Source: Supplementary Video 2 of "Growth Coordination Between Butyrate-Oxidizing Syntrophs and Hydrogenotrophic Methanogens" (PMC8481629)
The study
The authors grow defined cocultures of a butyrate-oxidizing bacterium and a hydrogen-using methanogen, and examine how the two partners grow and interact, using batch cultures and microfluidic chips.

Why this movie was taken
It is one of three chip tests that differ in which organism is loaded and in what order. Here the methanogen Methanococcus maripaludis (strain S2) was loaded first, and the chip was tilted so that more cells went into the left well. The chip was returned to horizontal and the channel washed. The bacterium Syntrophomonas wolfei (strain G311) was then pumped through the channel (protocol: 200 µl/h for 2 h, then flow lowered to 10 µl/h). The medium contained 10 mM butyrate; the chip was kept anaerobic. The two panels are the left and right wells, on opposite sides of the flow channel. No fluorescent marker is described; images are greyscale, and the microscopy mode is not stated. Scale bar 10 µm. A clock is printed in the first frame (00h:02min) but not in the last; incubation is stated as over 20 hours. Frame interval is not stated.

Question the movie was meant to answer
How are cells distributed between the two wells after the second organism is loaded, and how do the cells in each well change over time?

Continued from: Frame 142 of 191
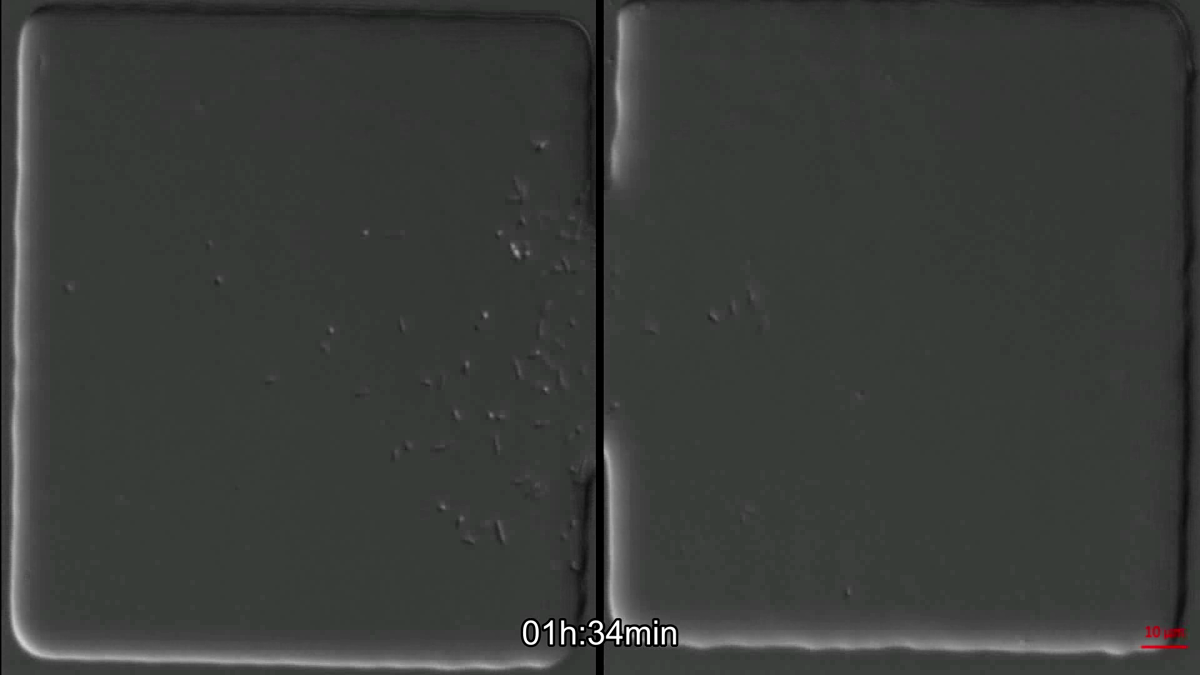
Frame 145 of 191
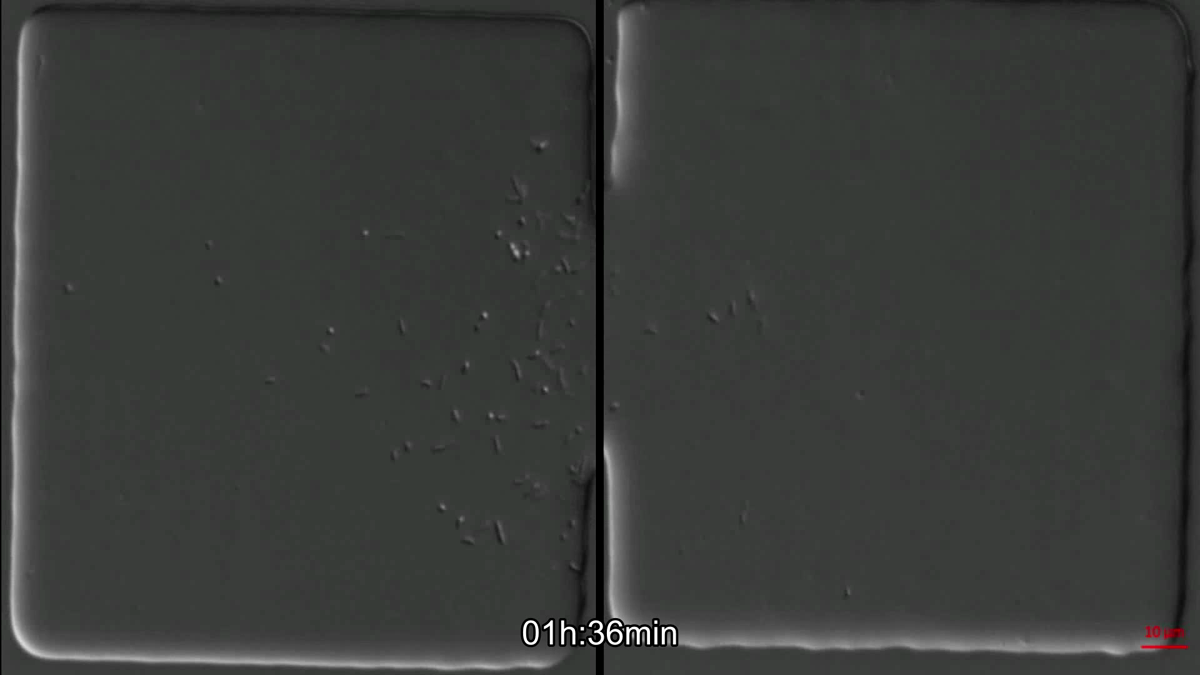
The arrivals in the right well now look like attached cells. The two newcomers and the body already lodged beside them stay in the same row from 94 to 96 min and sharpen into short, slanted rods. That fits *S. wolfei* sticking to the floor, where freely drifting cells would probably have scattered. If all three are rods, this is a small bacterial group with no clear methanogen in it, which favours delivery by flow over attraction to a partner.

Another slender body becomes visible about 45 µm away, in the lower part of the same well, where there was only a faint blur before. It is probably a rod settling, though the sharper focus may simply have revealed it.

In the left well, the small body farther in also stays put, so it too has probably attached. The crowd at the opening changes little and the deep cocci remain single, so this is retention with no sign of growth. The left-sided bias holds.

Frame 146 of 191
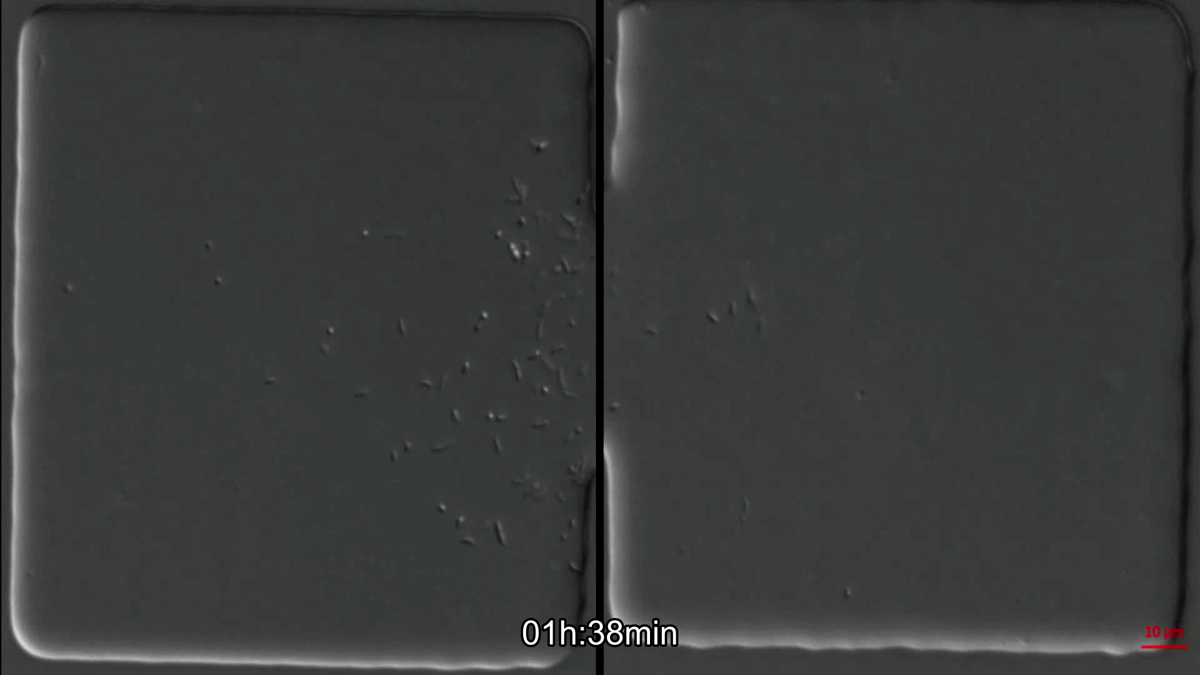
*S. wolfei* mostly holds still in both wells between 96 and 98 min. In the right well, the faint, slender body about 5 µm from the end of the row was already there at 94 min and keeps its place while sharpening slightly. It is probably a fourth rod lying a little above the floor, not a fresh arrival. The three older cells also stay put, which strengthens the view that all four are attached. The row still contains no clear methanogen, so the same current probably dropped these cells at one spot. The slender body lower in that well stays near its place but looks bent or tilted, as a rod held at one end might, or as two touching cells would.

In the left well, the cells that survived the thinning at the opening keep both position and angle, so they have probably attached more firmly than those that left. The one change there is a faint, curved string of slender elements, which becomes longer and better defined through the middle of the crowd, probably as rods lodge end to end. The deep methanogens remain undivided and fixed, so there is still no sign of growth, and the left-sided bias persists.

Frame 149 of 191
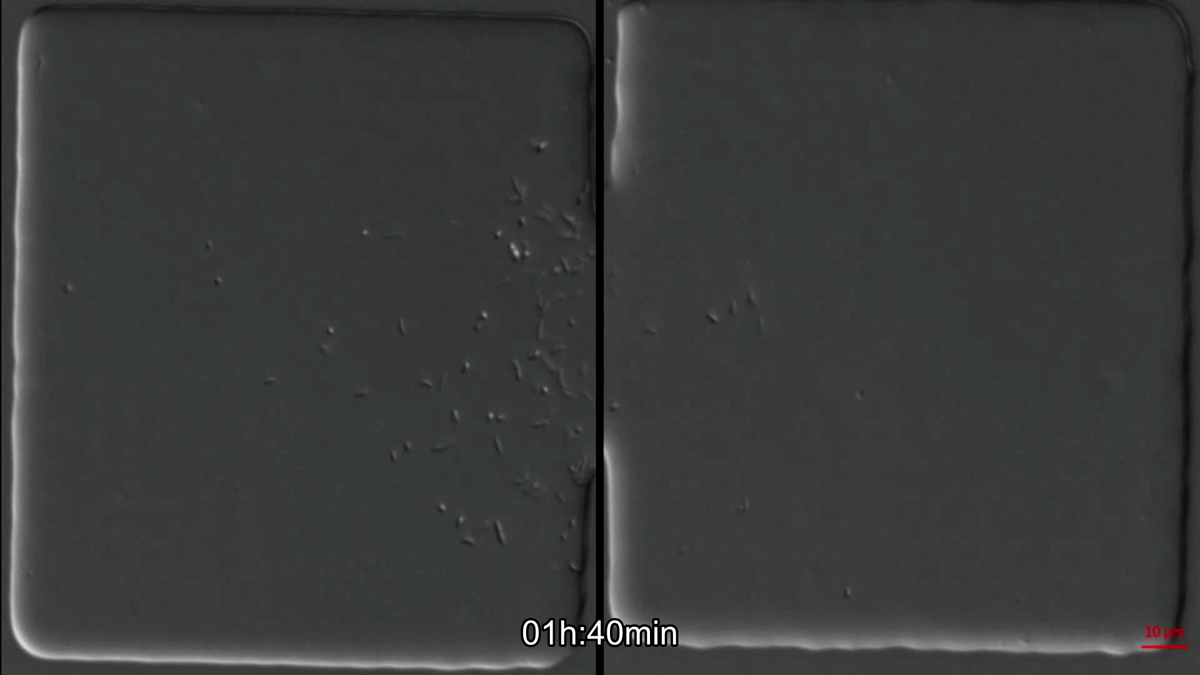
*S. wolfei* at the mouth of the left well is lodging partly as linked strings rather than as separate loose rods. Between 98 and 100 min the faint, curved string extends: slender elements are added above it, toward the cells by the inner wall, and at its lower end, until it runs for roughly 25 µm through the crowd. The part seen earlier stays in nearly the same place, and the bodies around it do not move. This fits rods catching end to end on cells already fixed, or on shared sticky material; the frames cannot show what links them. A few new bodies also appear at the edges of the crowd, so delivery is resuming after the loss at 94 min.

In the right well, the row of three rods and its neighbour hold still, so the fourth has probably attached. The slender body below them now looks compact, as a rod pivoting on one end would. The deep methanogens remain undivided, so there is still no visible growth.

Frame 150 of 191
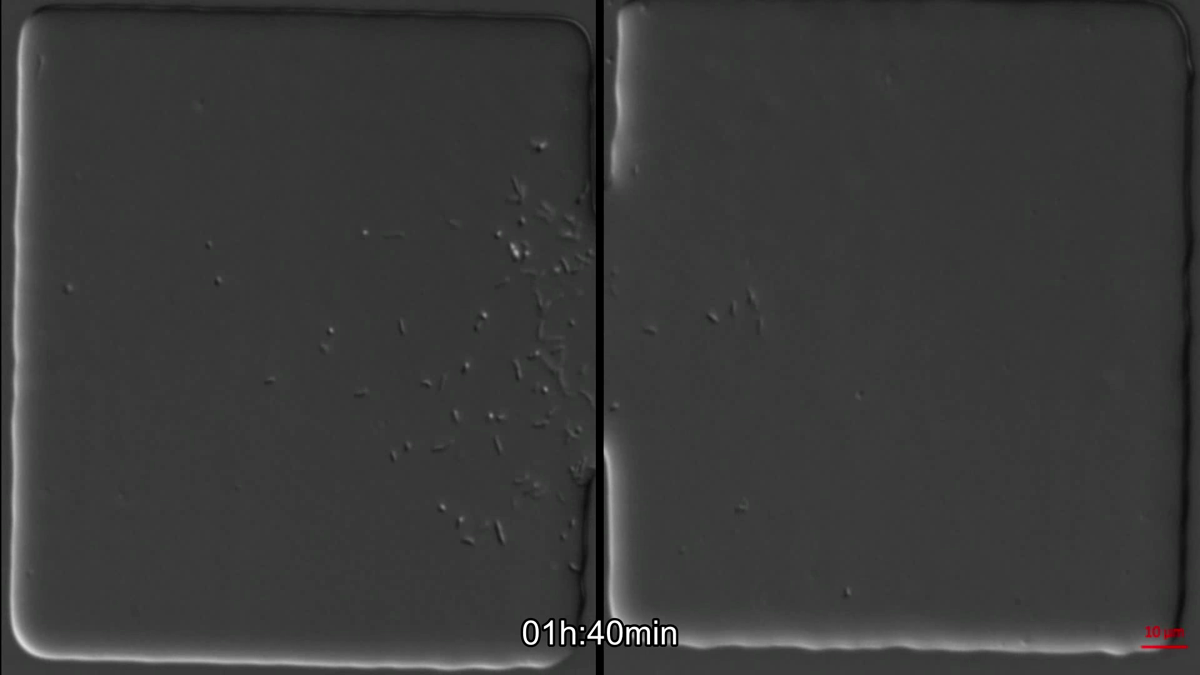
The partners show no measurable growth or new settlement here: the clock still reads 1 h 40 min, so little or no time has passed. In the left well, the deep methanogens and the scattered rods beyond the opening keep the same places and angles. The closely spaced pairs keep their gaps too, which fits attached cells but is too short a test to show lasting partnership.

The crowd at the opening is just as still. The *S. wolfei* string keeps its course and now stands out more clearly as one kinked line, with a forked lower part. The gain in sharpness comes without clock time, so its finer bends should not be read as movement. Joined rods, or rods caught end to end, remain plausible.

A faint slender body above the crowd may be another drifting rod. In the right well the row of short rods is unchanged, so the left-sided bias stands.

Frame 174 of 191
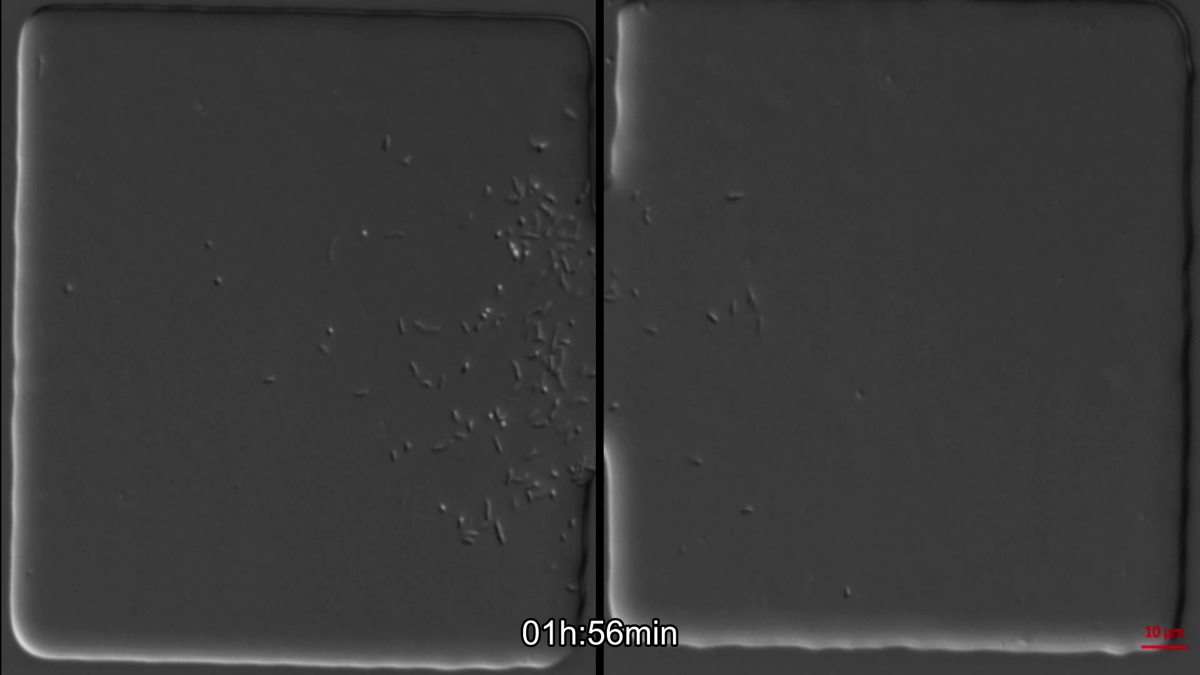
*S. wolfei* is again accumulating quickly near the end of the 2 h loading period, so the earlier slowdown and loss were temporary. From about 104 min the left mouth fills with distinct rods, and by 116 min they cover about a third more of it than at 100 min. Others settle farther in, including a slender one by 108 min near the rod that had been standing alone; a small body lodges in the upper part of the well by 108 min and a rod joins it there later. Sixteen minutes is too short for growth to explain this.

Two lodged round bodies now have company: extra cells join one by 108 min and the other by 114–116 min. Both round bodies arrived during loading, so they may be rods held end-on rather than methanogens. The stronger candidates for partner contact are still the two original methanogens that gained neighbours around 62–66 min, and those neighbours remain in place. The upper part of the string breaks up by about 106 min, but its forked lower part stays put as new rods pack around it, so it was at least partly anchored.

In the right well, bodies collect at the opening and one settles lower down by 112 min. A rod farther in keeps changing angle and position, so it is probably only loosely held or still drifting. The left-sided bias persists.

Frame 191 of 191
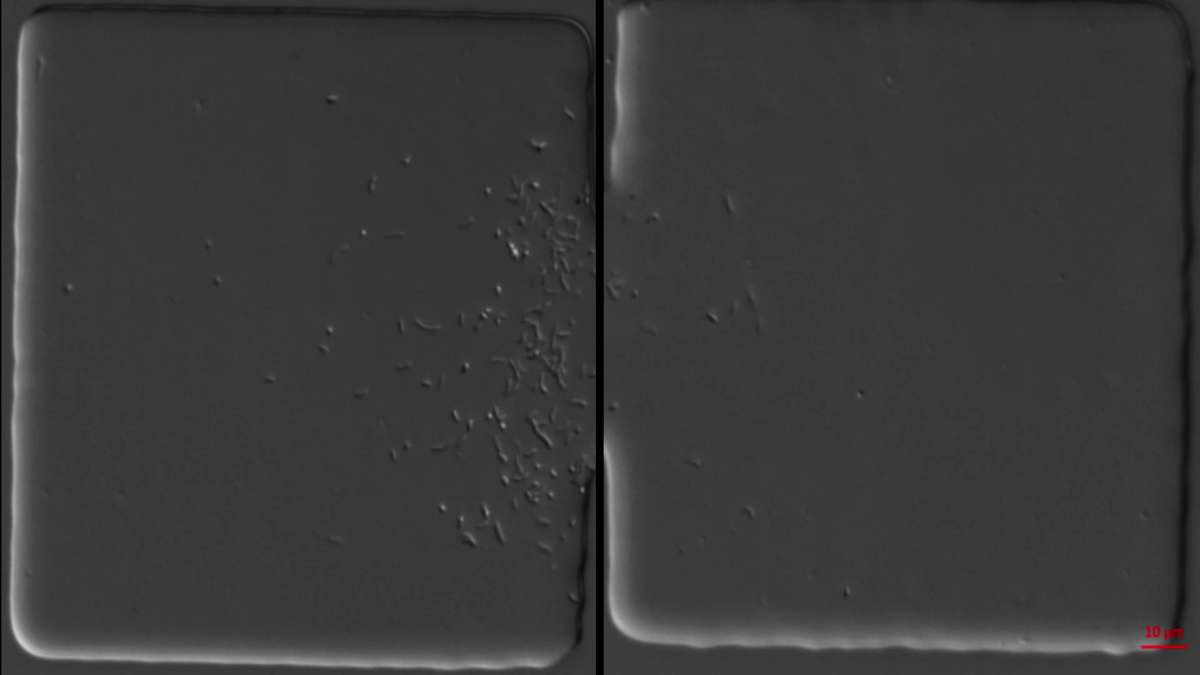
*S. wolfei* ends the visible record still accumulating at the mouth of the left well, where delivery and sticking, not growth, have built the population. The lower part of the crowd thickens most noticeably between about 1 h 56 min and 2 h 2 min. New rods lie end to end or against neighbours there, and nearly all the cells in the crowd then hold their places, so most have probably attached. The upper part of the crowd does not gain. Some compact bodies among them could be rods seen end-on or methanogens. Deeper in, one rod leaves its spot, and a small body lodges in the upper part of the well by 2 h 2 min and stays.

The right well shows no clear net gain: one rod swings to a new angle, as if loosely held, and other cells fade, leaving or going out of focus.

The original methanogens remain undivided, and two of them still have the close neighbours they gained about an hour ago. The last frames carry no clock. A few more rods gather in the middle of the crowd while the rest stay put, so probably only minutes pass. The movie therefore shows left-biased settlement, without proving attraction, and cannot show whether growth followed during the stated 20 h incubation.

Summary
The two partners share one energy economy. From other work, *S. wolfei* can oxidize butyrate only while hydrogen stays scarce (PMC5101538), and *M. maripaludis* keeps it scarce by using it to make methane. Closeness helps because hydrogen passes between them by diffusion.

The movie shows this community being assembled, with no visible growth. At 2 min about ten small bodies, probably methanogen cocci, lie in the left well and one or two in the right. New cells enter the left opening by 16 min, and slender rods, probably *S. wolfei*, are clear there by 34 min. Some drift, pivot or leave while others stick. The left crowd grows through 82 min and slows around 86–92 min. By 94 min, as the chip shifts slightly, about a third of the cells at the left mouth are lost or turned. The crowd then recovers and thickens again from about 104 min to the end. The right well gains a small row of rods at 94 min and a few later cells. The original methanogens stay fixed and undivided. The coculture doubles in about 57 h in other work (PMC6093938), so such gains must come from delivery and retention.

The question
The movie answers this partly. Distribution is clear: the left well, seeded with more methanogens (frame 1), also receives most of the bacteria, mainly within about 30 µm of its opening (frames 74, 146). By frame 191 it holds roughly a hundred or more cells, against perhaps 15–25 in the right. Identity rests on shape alone.

Change over time is answered only for loading: cells accumulate on both sides, far more on the left. Growth is not answered, because the last readable clock is about 2 h, the final frames carry none, and the stated 20 h cannot be seen.

Nor does the movie show why the left is favoured. In the companion test without methanogens (Supplementary Video 3), *S. wolfei* loaded onto a right well already rich in *S. wolfei* ended with about equal gains on both sides. That fits a methanogen effect here. Yet early in that test the sparse left well gained about twice as much as the right, so a left-leaning flow could also contribute. One chip of each kind cannot decide.

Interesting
First, the rods crowd the opening rather than surrounding the deep methanogens. This suggests that flow and sticking set the pattern; about ten cocci would probably make only a weak chemical cue. I am fairly confident of the pattern, less of the cause. Loading the bacteria with the methanogens in the opposite well, or loading inert beads, would test it.

Second, attachment looks gradual. Some rods turn while staying in place, as if held at one end, and one brief disturbance removed or turned about a third of the mouth crowd while most deeper cells stayed. The loss itself is clear; attachment beginning at a pole is a guess, since focus shifts mimic turning. Faster imaging near the floor, with controlled flow pulses, would test it.

Third, two original methanogens gain close neighbours by 62–66 min that stay to the end, which could be early partnerships. Confidence is low: one lies in a crowded place, and several other round bodies with company arrived during loading and may be rods held end-on. Methanogen F420 autofluorescence could identify partners; comparing contact times and spacing with random placement, then following division for days, would show whether contact matters.

